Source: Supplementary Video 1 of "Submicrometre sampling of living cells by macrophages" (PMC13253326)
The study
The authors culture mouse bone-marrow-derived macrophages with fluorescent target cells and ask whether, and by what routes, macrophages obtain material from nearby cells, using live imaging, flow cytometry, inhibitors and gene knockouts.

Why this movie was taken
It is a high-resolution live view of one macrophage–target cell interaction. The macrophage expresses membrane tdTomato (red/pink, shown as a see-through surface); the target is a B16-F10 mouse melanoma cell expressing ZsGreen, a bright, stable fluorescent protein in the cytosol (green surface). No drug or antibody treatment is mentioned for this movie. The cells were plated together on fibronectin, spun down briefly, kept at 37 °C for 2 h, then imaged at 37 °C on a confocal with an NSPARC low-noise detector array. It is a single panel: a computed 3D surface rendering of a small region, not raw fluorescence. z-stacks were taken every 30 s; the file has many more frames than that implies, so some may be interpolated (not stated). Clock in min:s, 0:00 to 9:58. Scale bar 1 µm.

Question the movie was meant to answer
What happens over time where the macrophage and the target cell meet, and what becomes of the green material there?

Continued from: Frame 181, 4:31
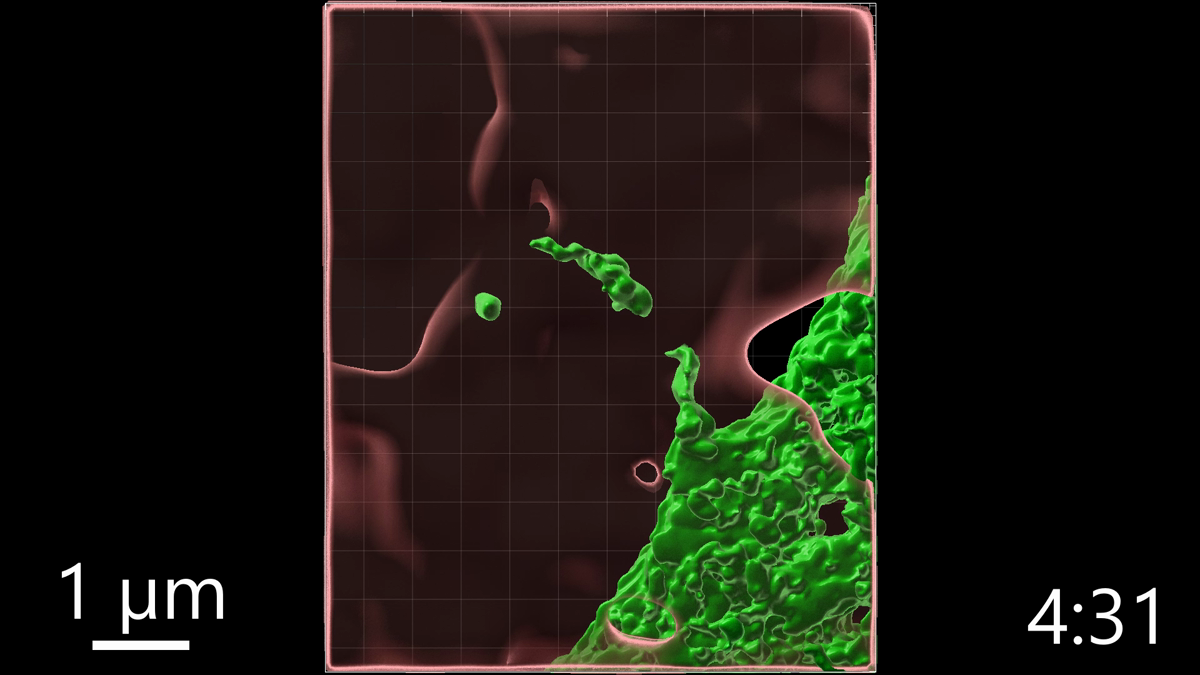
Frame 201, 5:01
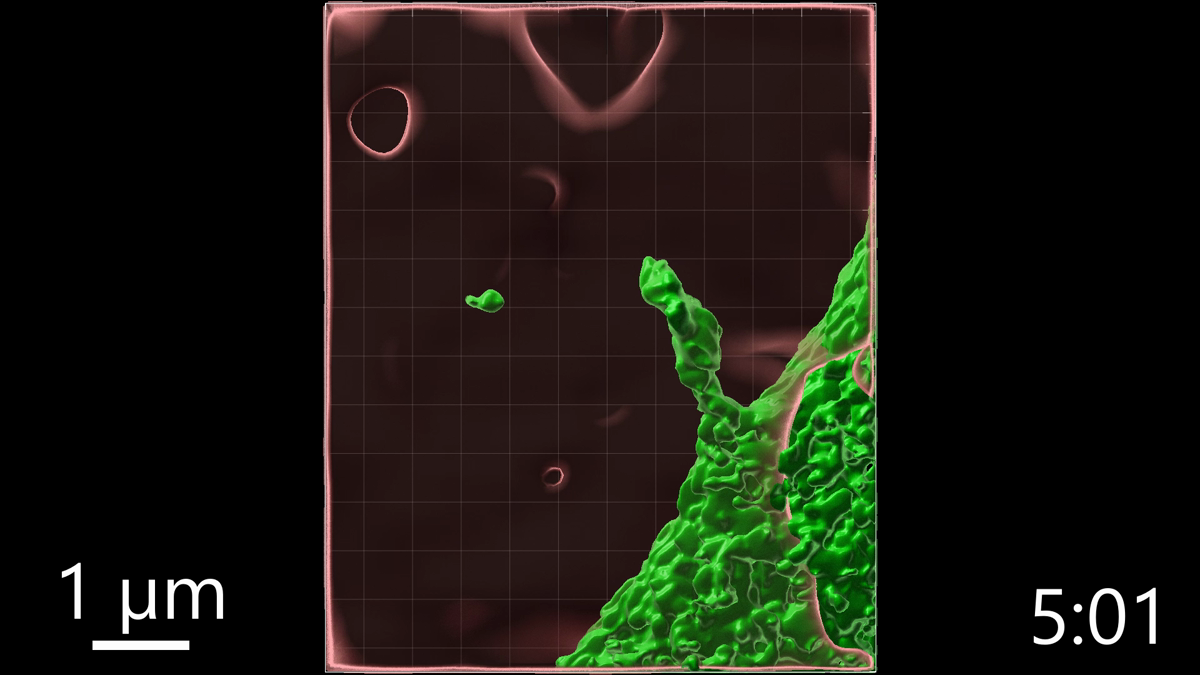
The melanoma tether is whole again, so the apparent break along its shaft was probably not a completed cut. A continuous process about 1.6 µm long and 0.4 µm thick now rises from the tumour cell, and the loose strand beyond it is gone. Its tip lies about 1.2 µm closer to the tumour cell than the strand's far end did. Most likely a hidden neck persisted and the strand recoiled as its cytoplasm flowed back into a thicker stalk. Loss of the strand while the stump regrew would look similar in one step between stacks.

The small bead behaves differently: it stays almost in place, now with a short tail, about 1.4 µm from the tether tip. Its failure to recoil makes it the best candidate for released melanoma cytoplasm.

The macrophage has filled the gap beside the tumour cell while exposing more of it farther in. Its pocket at the former strand tip is fainter and empty, and no membrane clearly rings the bead, so internalization remains unproven.

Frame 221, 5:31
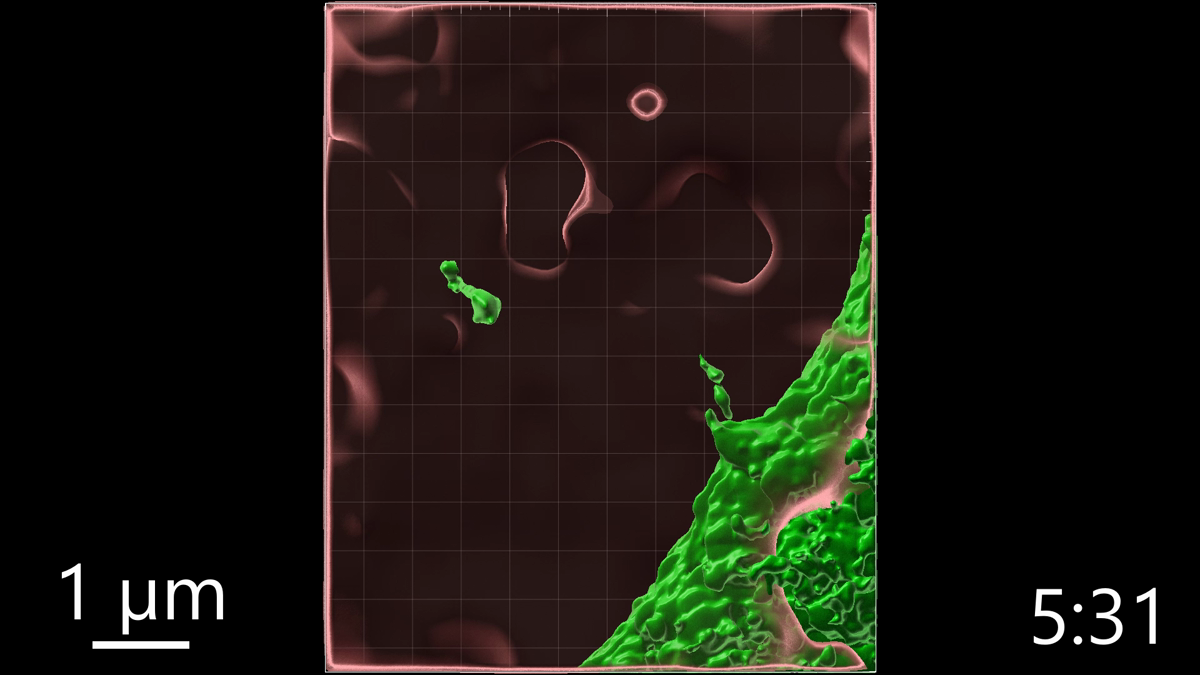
The melanoma tether has collapsed while the outlying piece of its cytoplasm has stayed behind, strengthening the case that this piece is free. The 1.6 µm rod has shrunk to a row of slender beads reaching only about 0.7 µm from a small cone, so its ZsGreen has probably drained back into the tumour cell, though loss of the outer rod is possible. The gap to the outlying piece has widened from about 1.4 to 2.1 µm without the piece being dragged along.

That piece has lengthened from about 0.4 to 0.75 µm, its main body nearly fixed and its tail extending away from the tumour cell. ZsGreen cannot be synthesized there, so the piece was probably stretched, joined by an unseen fragment, or fed through a hidden thread before separation.

The macrophage has advanced about 1 µm over the exposed melanoma surface and formed new hollow profiles, one within roughly 0.5 µm of the piece. These are probably vacuoles or membrane folds; they hold no visible ZsGreen, and none encloses the piece, so uptake remains unproven.

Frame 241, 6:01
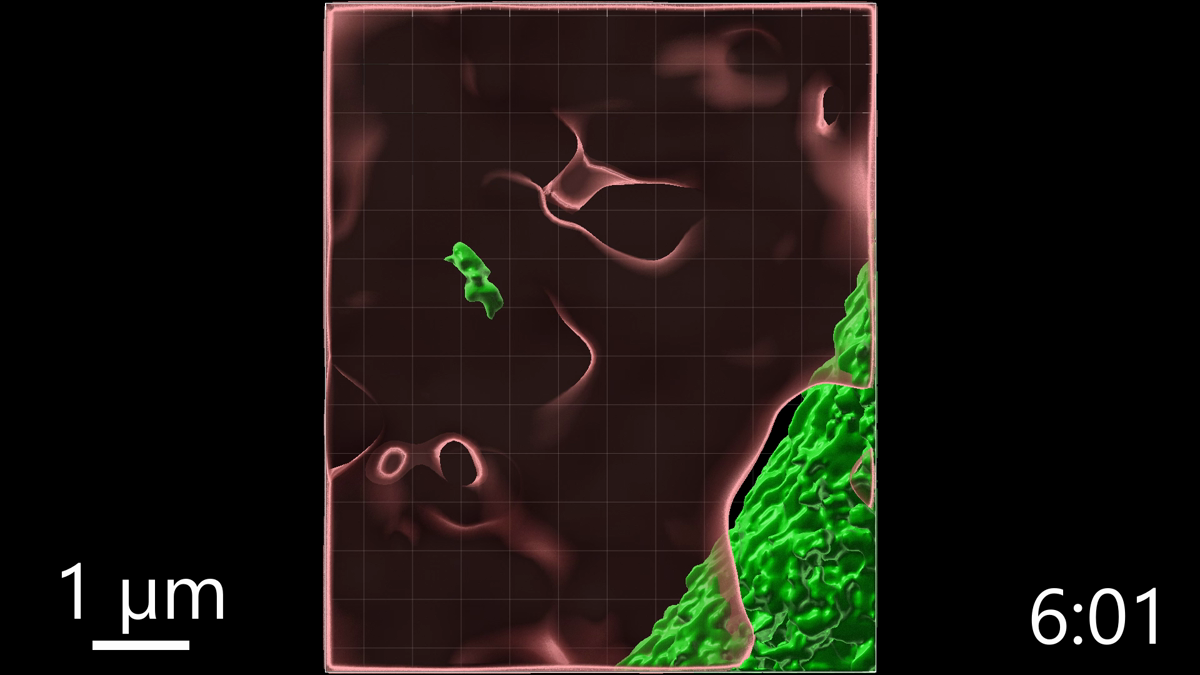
The melanoma cell has lost its visible tether, leaving one piece of its cytoplasm stranded beneath the macrophage's near surface, the strongest evidence so far that this piece is free. The beads and their cone are gone, probably because the remaining strand recoiled and its ZsGreen drained back, though beads too small to render could persist. The tumour margin has also retreated about 0.3–0.4 µm and is smooth at the old root, yet the piece, now about 3 µm away, has shifted by only 0.1–0.2 µm. That independence suggests the macrophage holds it. Its tail and body have evened into a stubby rod of similar length, so cytoplasm probably redistributed within it rather than being added.

The macrophage has withdrawn its sheet by roughly 0.5–1 µm, opening a narrow cleft beside the tumour cell near the former root. Local disengagement may have removed the pull sustaining the tether. New hollow profiles and a fold appear elsewhere in the macrophage, without visible ZsGreen. One sheet of macrophage membrane covers the piece, probably with the opposite face behind it, but none rings it. Release looks likely; a sealed compartment remains unproven.

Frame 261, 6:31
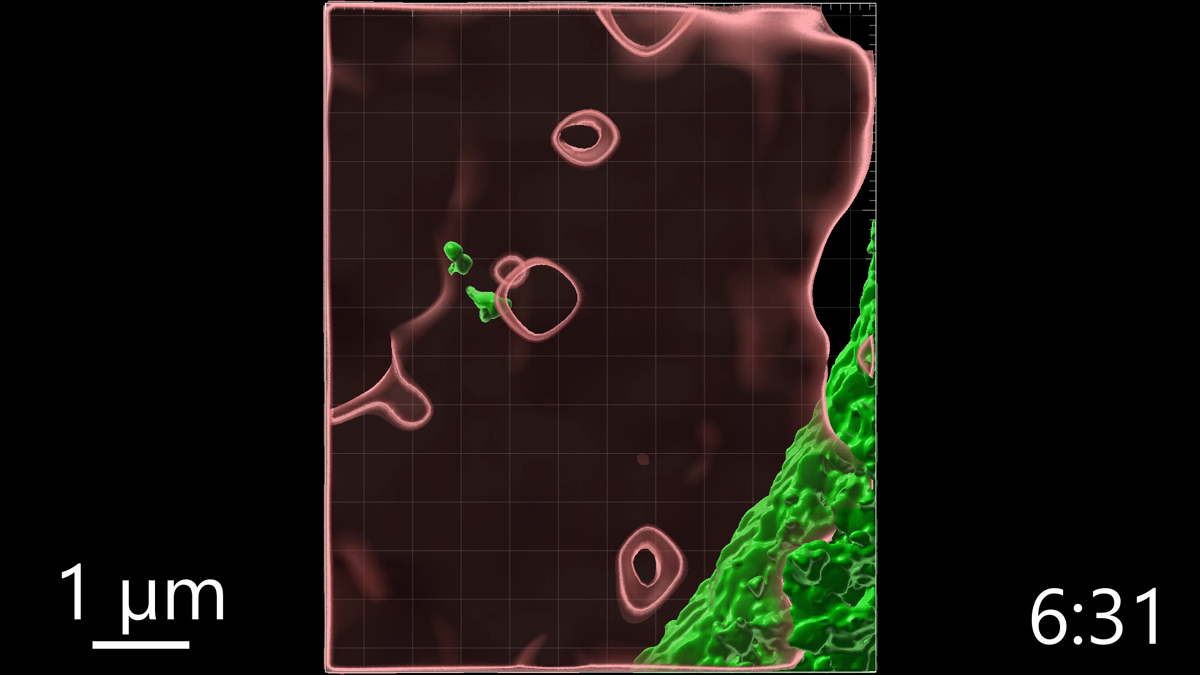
The stranded melanoma cytoplasm seems to be breaking up within the macrophage's territory while staying about 3 µm from the tumour cell. Its stubby rod is now two ZsGreen pieces, each about 0.3–0.45 µm long and some 0.15 µm apart, near the rod's former ends. It had a waist there, so stretching and pinching of a membrane-bound fragment would fit, although a hidden neck could persist. No tether has regrown, which further supports release.

The macrophage now has a rounded profile about 0.8 µm wide against the nearer piece, with a smaller one beside it. The piece's end overlaps the larger rim, the closest association yet with a possible vacuole, macropinosome or cup. Most of its interior lacks ZsGreen and the outer piece lies apart, so enclosure remains unproven.

The macrophage has resealed the cleft at the former root but withdrawn farther along the tumour flank, opening a gap up to 0.5 µm wide. Its contact is thus still being rebuilt, not simply disengaging.

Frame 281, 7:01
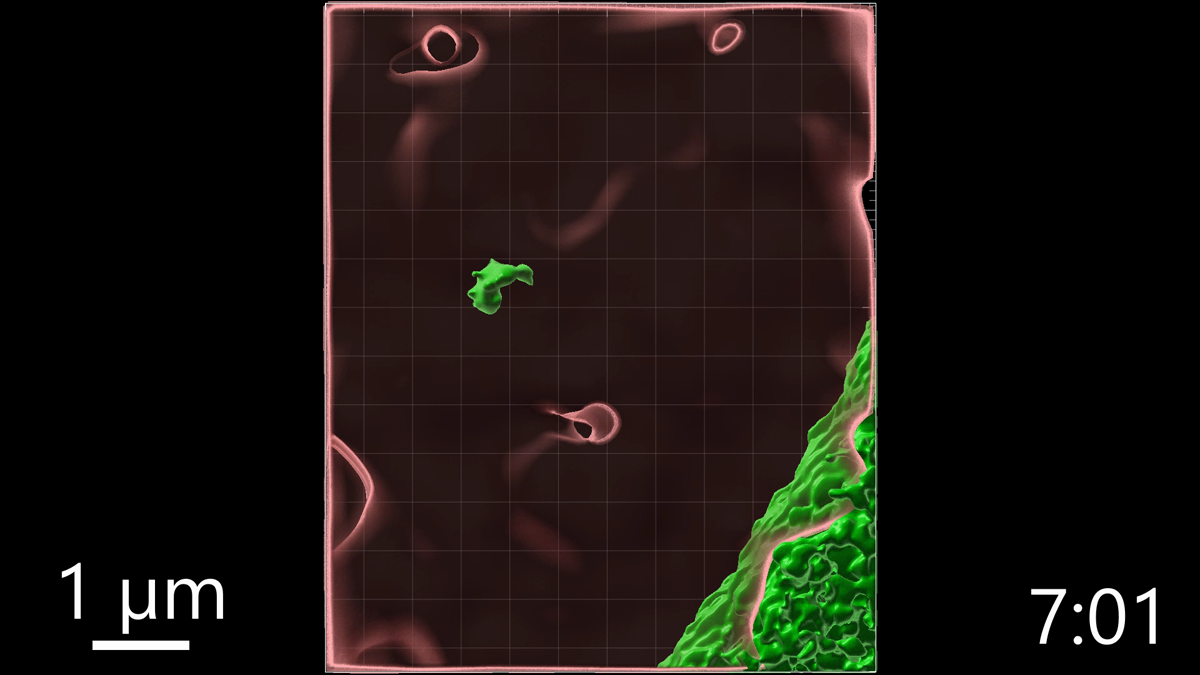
The melanoma fragment is one piece again, so the break-up I read at 6:31 was probably not a lasting split. Its two parts now form a bent, lobed body of ZsGreen-filled cytoplasm about 0.65 µm across, lying between their former positions. A hidden neck probably recoiled and rounded the fragment up; touching or fused pieces would look similar. The fragment remains about 3 µm from the tumour cell with no visible tether, so its isolation has now lasted through several stacks. That strengthens the case for transfer to the macrophage.

The rounded macrophage profile that touched the fragment has gone, and nothing visible replaces it as a rim. It was probably a transient vacuole, cup or fold that did not mature into a visible enclosure here, so sealed uptake is still unproven.

The macrophage has spread back over the open tumour flank, nearly closing the gap and veiling the margin, probably through renewed actin-driven protrusion. Contact thus resumes without a new tether appearing.

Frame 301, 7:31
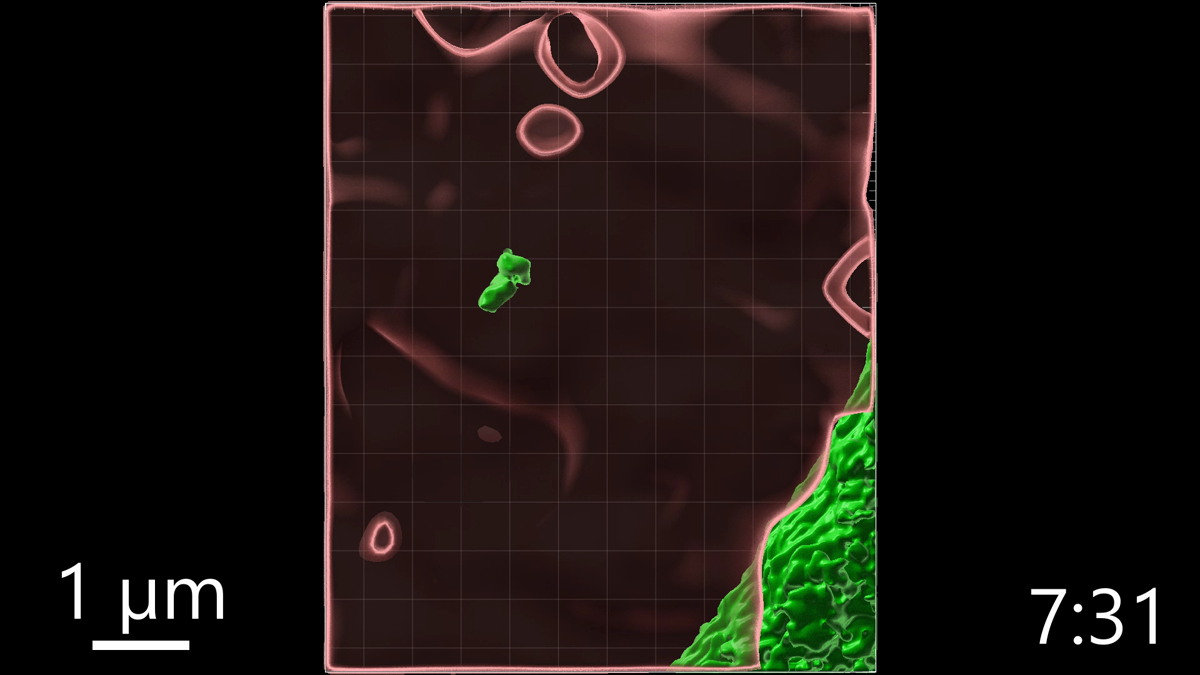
The melanoma fragment stays parked in the macrophage's territory, so its isolation now looks stable. Its centre has moved by only about 0.1 µm, and it remains over 3 µm from the tumour cell with no tether. Its bent body has straightened into a rod about 0.7 µm long, two lobes joined by a waist. The ZsGreen-filled cytoplasm was probably redistributed within a flexible membrane, without clear gain or loss.

The macrophage's membranes turn over much faster than the fragment moves. The teardrop profile beyond it has gone, while a long fold and larger hollow profiles, probably vacuoles or infoldings, have appeared without visible ZsGreen. The fragment is therefore probably held by adhesion or inside a tight-fitting compartment. No rim is visible, although a close-fitting membrane might escape this rendering, so internalization remains unproven.

Along the tumour flank, the macrophage has drawn its veil back by about 0.5 µm but still covers the lower margin. Contact is again being remodelled without pulling out a new tether.

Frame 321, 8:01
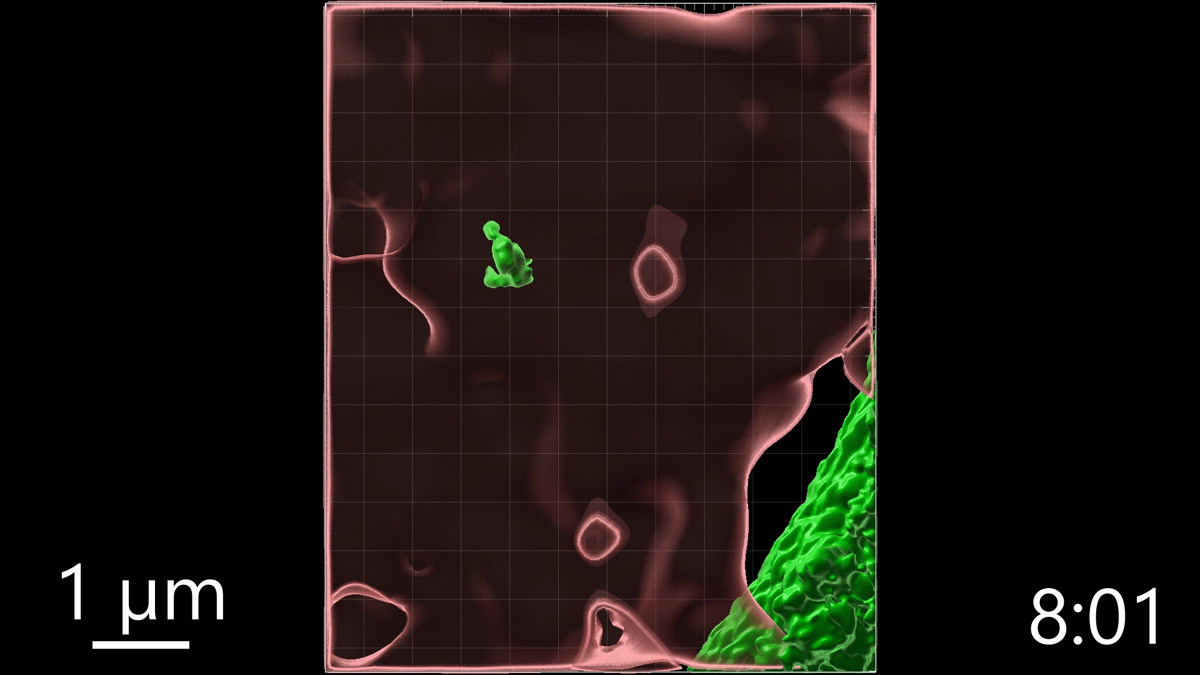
The macrophage has peeled back from the melanoma flank, yet the fragment stays with it, so the fragment no longer seems to depend on close contact along that stretch. The macrophage edge has withdrawn by roughly 0.6–0.7 µm, opening a cleft about 2.5 µm long and up to 0.5 µm wide, while remaining in contact at both ends. The melanoma margin has barely moved, so macrophage retraction, probably by local actin remodelling, accounts for most of the gap. No visible ZsGreen strand crosses the cleft, where no macrophage veil would hide one, which further supports release.

The fragment has shifted only about 0.25 µm and is still roughly 0.7 µm long, but it now has a broad base and a small bead on a thin neck. Its membrane was probably being deformed and its cytoplasm redistributed; the bead could be an early pinch, though such necks have rejoined before.

The macrophage's hollow profiles have been replaced again. The nearest new one lies about 1.5 µm from the fragment without visible ZsGreen, so enclosure remains unproven.

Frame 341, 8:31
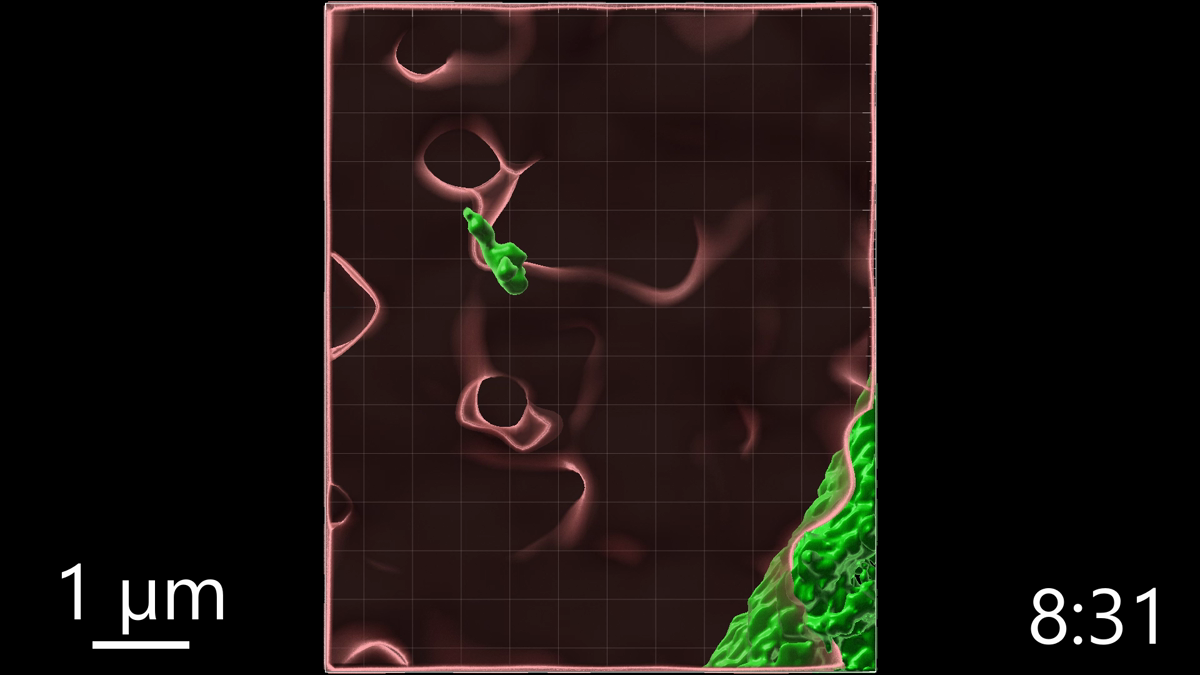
The macrophage now has membrane folded directly against the stranded melanoma fragment, its closest association yet with a possible cup or pocket. A curved rim hugs one side of the fragment and links to a hollow profile about 0.8 µm wide just beyond its outer tip, while a long fold runs about 2 µm from its other end. This would fit a membrane groove or infolding that holds the fragment. The hollow itself contains no visible ZsGreen, and no rim closes around the fragment, so sealed uptake remains unproven.

The fragment has lengthened from about 0.7 to 1.0 µm and slimmed while staying in place. The macrophage membrane has probably stretched or reoriented it. The bead has merged into a tapered end, so its thin neck was not a lasting pinch.

The macrophage has also advanced about 1 µm, closing the cleft and veiling the melanoma margin, probably by actin-driven protrusion. No tether has regrown with this renewed contact.

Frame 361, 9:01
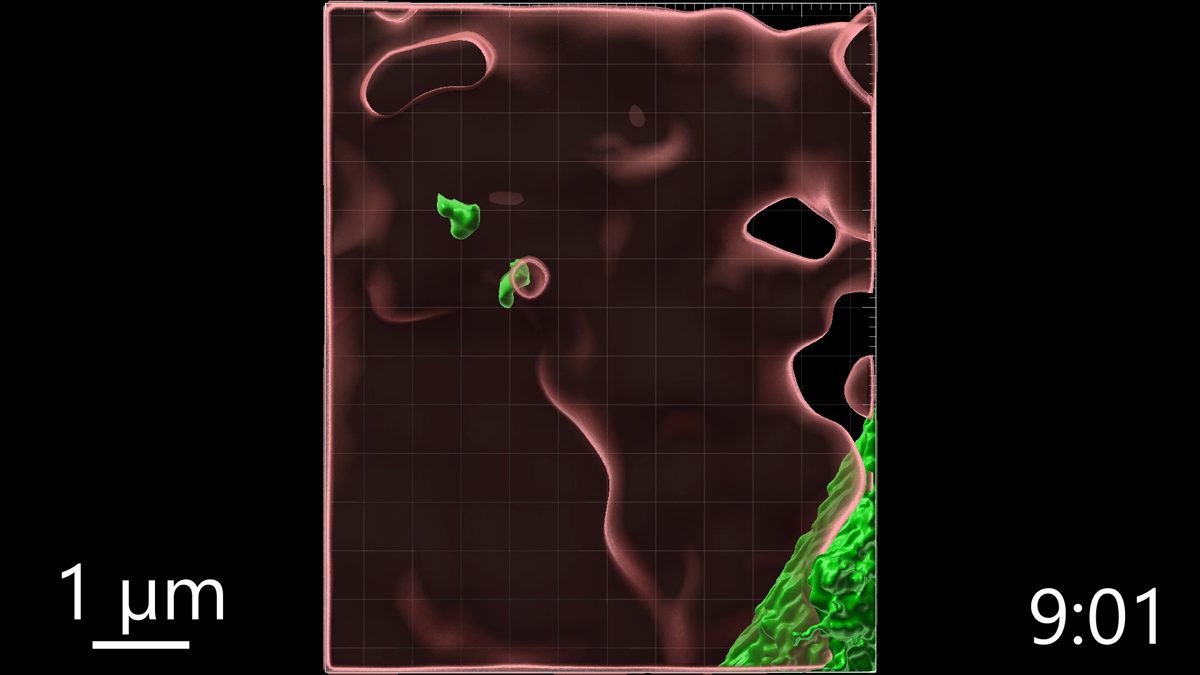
The macrophage may now be dividing its captured melanoma cytoplasm. The roughly 1 µm fragment has become two ZsGreen pieces, each about 0.4–0.5 µm long, near its former ends. Stretching and necking of a membrane-bound fragment would fit. The gap, about 0.5 µm, is much wider than the 6:31 gap of 0.15 µm, but that one rejoined, so a hidden thread remains possible. Both pieces stay more than 3 µm from the tumour cell without a tether.

A sheet of macrophage membrane covers both pieces, and a round macrophage profile about 0.4 µm wide now adds a further layer over part of the nearer one, perhaps a small vesicle or cup engaging it. The rest of that piece lies outside the ring, so sealed uptake remains unproven. The rim and hollow that hugged the fragment at 8:31 are gone, so that pocket was transient.

The macrophage has opened gaps about 1 µm wide by the upper tumour flank while still veiling the lower margin. This suggests that holding the pieces does not require uninterrupted contact with the tumour cell.

